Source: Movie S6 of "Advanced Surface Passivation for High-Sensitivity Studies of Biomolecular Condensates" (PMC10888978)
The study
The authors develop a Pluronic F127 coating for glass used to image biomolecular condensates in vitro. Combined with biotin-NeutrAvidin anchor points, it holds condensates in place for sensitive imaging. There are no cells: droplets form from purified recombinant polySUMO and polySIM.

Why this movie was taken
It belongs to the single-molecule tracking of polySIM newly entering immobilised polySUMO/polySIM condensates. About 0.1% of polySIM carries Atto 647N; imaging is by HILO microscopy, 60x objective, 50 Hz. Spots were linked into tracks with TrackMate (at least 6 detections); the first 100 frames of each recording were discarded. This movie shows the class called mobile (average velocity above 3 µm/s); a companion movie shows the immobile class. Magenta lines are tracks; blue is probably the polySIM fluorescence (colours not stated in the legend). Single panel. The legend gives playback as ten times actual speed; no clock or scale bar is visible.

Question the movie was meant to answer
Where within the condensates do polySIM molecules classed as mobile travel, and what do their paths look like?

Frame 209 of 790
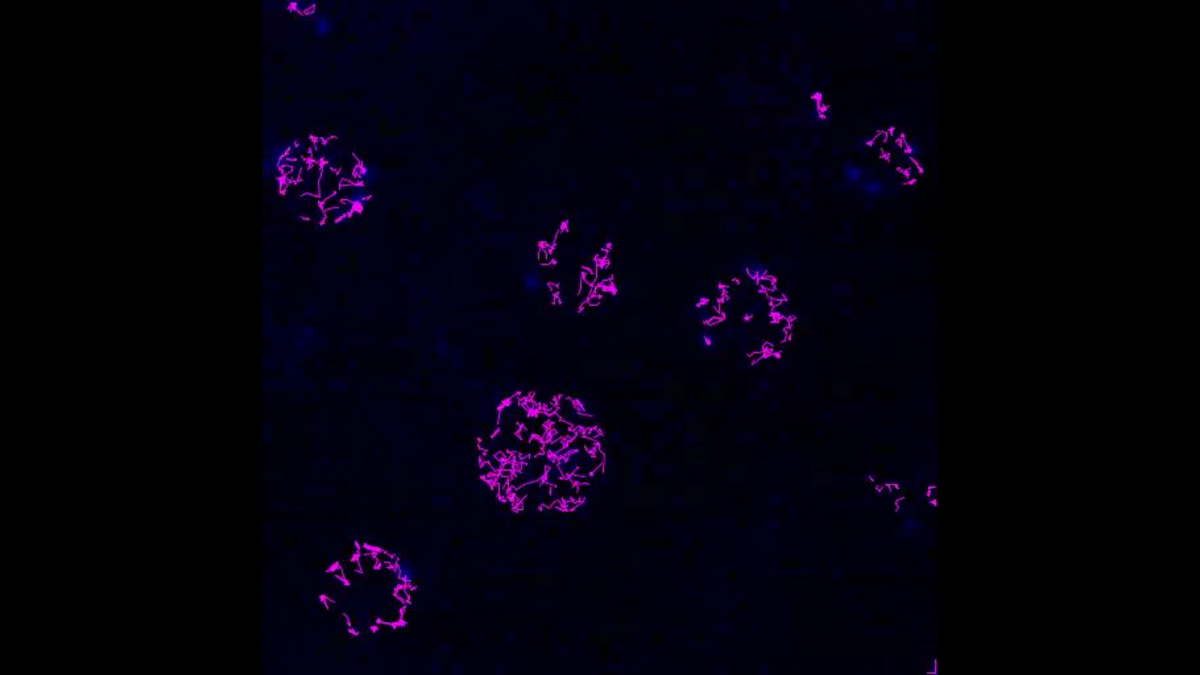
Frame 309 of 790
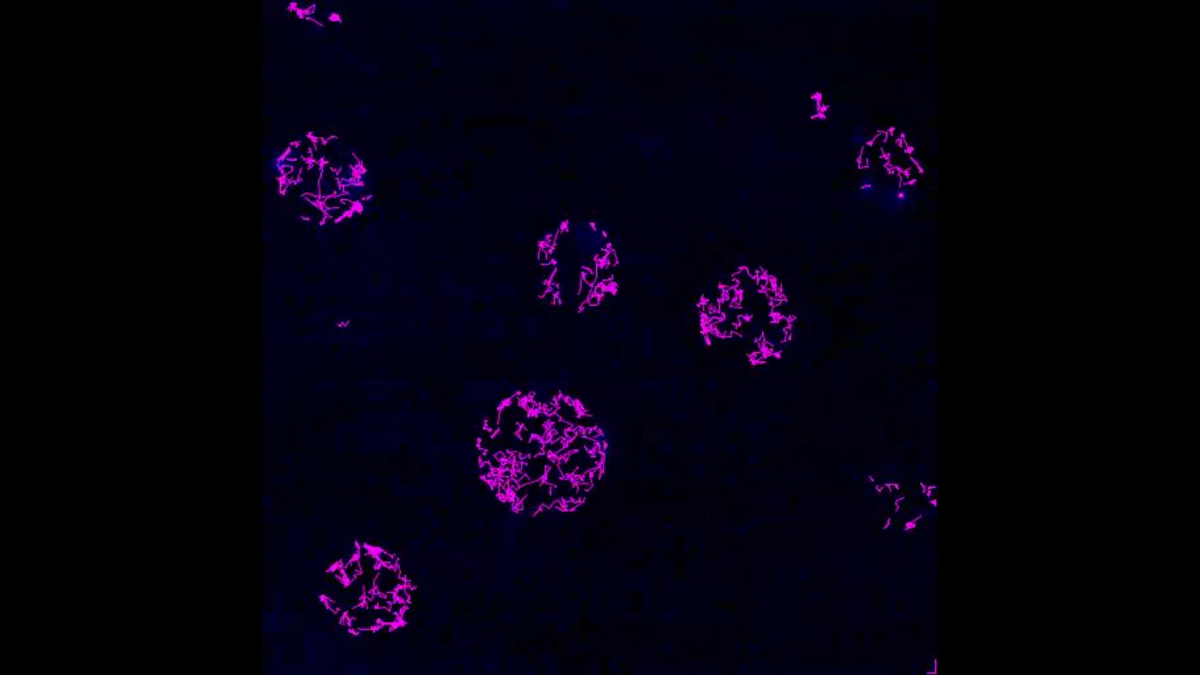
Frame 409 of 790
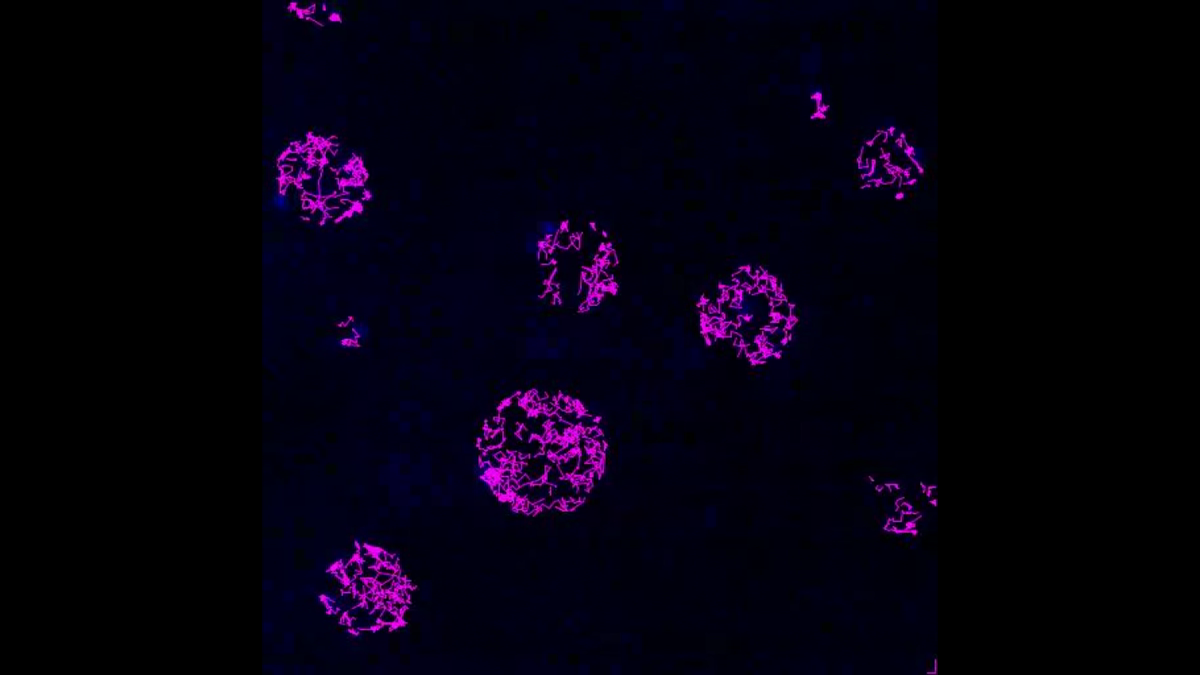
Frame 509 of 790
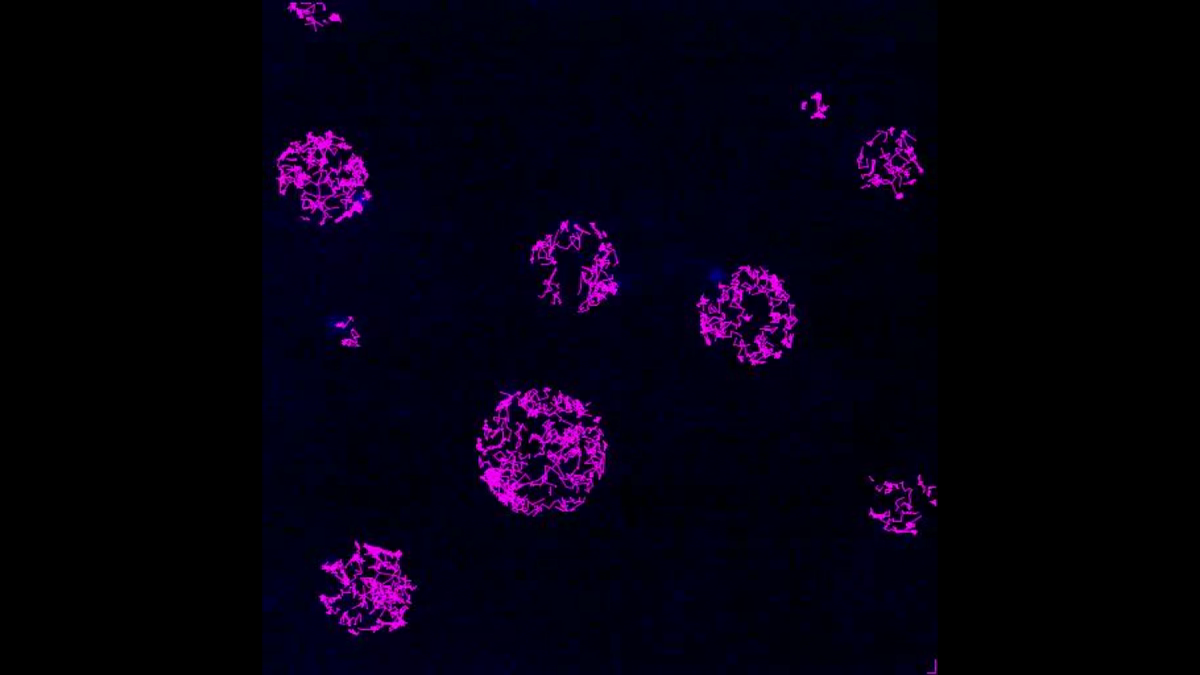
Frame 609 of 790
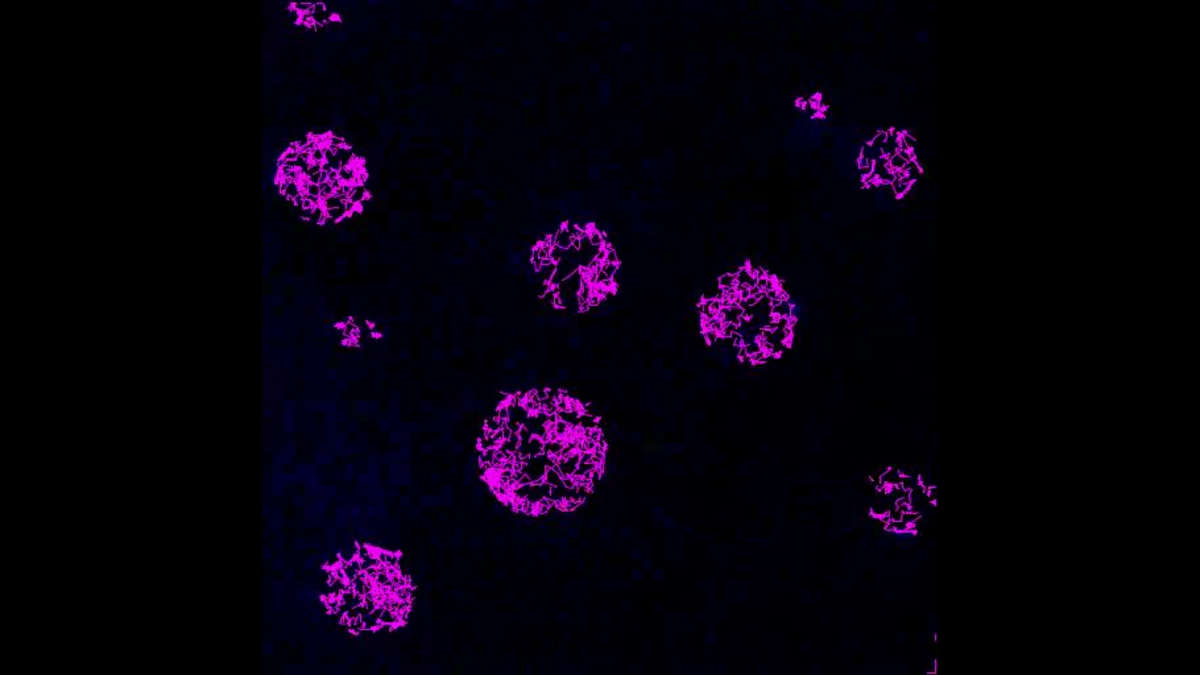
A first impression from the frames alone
PolySIM keeps returning to one rim spot where the mobile tracks leave a notch. Seen: polySIM signal appears at nearly the same place on the upper-left outline at frames 272, 339, 474, 509, 519 and 586. Mobile tracks stay sparse in that sector while the rest of the rim fills. The notes do not mention this. Inference: this may be a fixed capture site, such as free SUMO, a neighbouring nano-droplet touching the rim, or a surface anchor, that holds polySIM long enough to keep it out of the mobile class. One long-lived or blinking molecule could explain adjacent sightings such as 509 and 519, but less easily the whole span. Only sampled frames were compared, so the recurrence rate is unknown.

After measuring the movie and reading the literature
Repeated rim flashes are scattered, not one site
Labelled molecules appeared seven times on one side of a protein droplet's edge, but they landed at different places along about 0.4 micrometre of rim, and after counting all seven droplets the clustering is no stronger than chance could give.

The question is whether polySIM keeps returning to one special point on the rim of the right-central condensate, where mobile tracks leave a notch.

The flashes are real. Movies S3, S5 and S6 are one recording drawn with all, immobile and mobile tracks. Seven bright visits occur on the upper-left rim between frames 79 and 603, and the reader's frames cover five of them. Summed over time, this is the brightest stretch of that rim.

They are not at one point. Centres scatter about 1 px within a visit and about 4 px in each axis between visits, over 0.43 um. Frames within a visit are not fully independent, so I also compared the halves of 23 tight long visits: 90% shift by less than 1.8 px, while 20 of 21 pairs of visits here are more than 2 px apart. One pair does coincide, and three of seven lie within 3.6 px. The droplet centre is steady and the visit angles are not ordered in time.

Whether the arc is favoured is less clear, and some measurements go against chance. At the default cut, 7 of 35 visits in one 0.56 um arc is ordinary (p=0.29). Brighter and dimmer cuts and occupied time give nominal p values of about 0.009-0.05. Corrected for all statistics tried, this condensate has p=0.035; corrected for seven condensates, p=0.20, and another condensate does equally well. The scan would find a strong site (6 of 35 visits, 93%) but would usually miss a weak one (4 of 35, 27%). Dwell is ordinary (p=0.27).

The notch is moderate. Mobile cover is half the rim median, but another gap in the same rim is almost empty, and the notch partly fills late. Slow molecules are left out of this movie by design, yet new immobile-track pixels accompany only 3 of 7 visits. The other four may lie over earlier dots or may never have become accepted tracks, so exclusion as immobile molecules is shown for a minority.

The best explanation is ordinary rim stays, as the paper reports by radius: fewer mobile molecules at the periphery in seven condensates (Fig. 5F). Binding as the cause is the authors' proposal, and was not tested here; nor was molecular identity, or any anchor or SUMO label (Fig. 4). Local confinement in condensates is known in FUS. A broad favoured arc is not excluded. The raw track table, tested for angular clustering across independent recordings, would settle it.

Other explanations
1) One fixed capture point (free SUMO, touching nano-droplet, anchor): untestable directly, because polySUMO and NeutrAvidin were not imaged here. Against: centres span 0.43 um, and no droplet is seen touching there in the low-resolution bright-field panel. For: one pair of visits coincides and 3 of 7 lie within 3.6 px. Anchors lie on the glass under the droplet and are dense in other samples (Fig. 4), which does not single out this arc. About 4%.
2) A 0.4-0.5 um arc richer in binding sites: for, p=0.035 corrected within this condensate; against, p=0.20 over 7 condensates, ordinary dwell, immobile cover slightly below the rim median (0.193 against 0.229). About 12%.
3) One blinking or wandering molecule: could explain one visit, less easily 7 visits at several positions over about 500 frames. Identity cannot be tested. About 2%.
4) Drift or rotation of the droplet: centre steady, angles not ordered in time. About 1%.
5) Compression artefact: spots recur in three encodings and no S6 frames are near-duplicates. About 1%.

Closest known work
Nearest: PMC10888978 (source, opened) and its PNAS version PMC11145189 (opened): same molecules, same rim enrichment of slow molecules, averaged by radius and not by angle. PNAS also lists viscoelastic, conformational and surface-tension explanations.
PMC12047979 (opened): FUS condensates, HILO tracking; nanodomains that confine molecules, more often at the surface with some guest molecules. Different protein and formal clustering.
PMC10264073 (opened): PSD condensates; molecules switch between confined and mobile states.
PMC10526803 (search opening only): mRNA confined at granule boundaries in cells.
Left as new: nothing established; only an uncorrected hint of angular unevenness in 1 of 7 condensates, or 2 of 7 counting condensate 4.

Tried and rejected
First Gaussian fits took wrong spots in some frames of visits B, D and G (permutation p=0.05); refitted with location and width limits, which also favours tight within-visit scatter. Frames-per-exposure calibration: many tracks appear within one or two kept frames, so times are left in movie frames. My first statement that all these visits are immobile-class was dropped: only 3 of 7 add immobile-track pixels. First load ran out of memory.

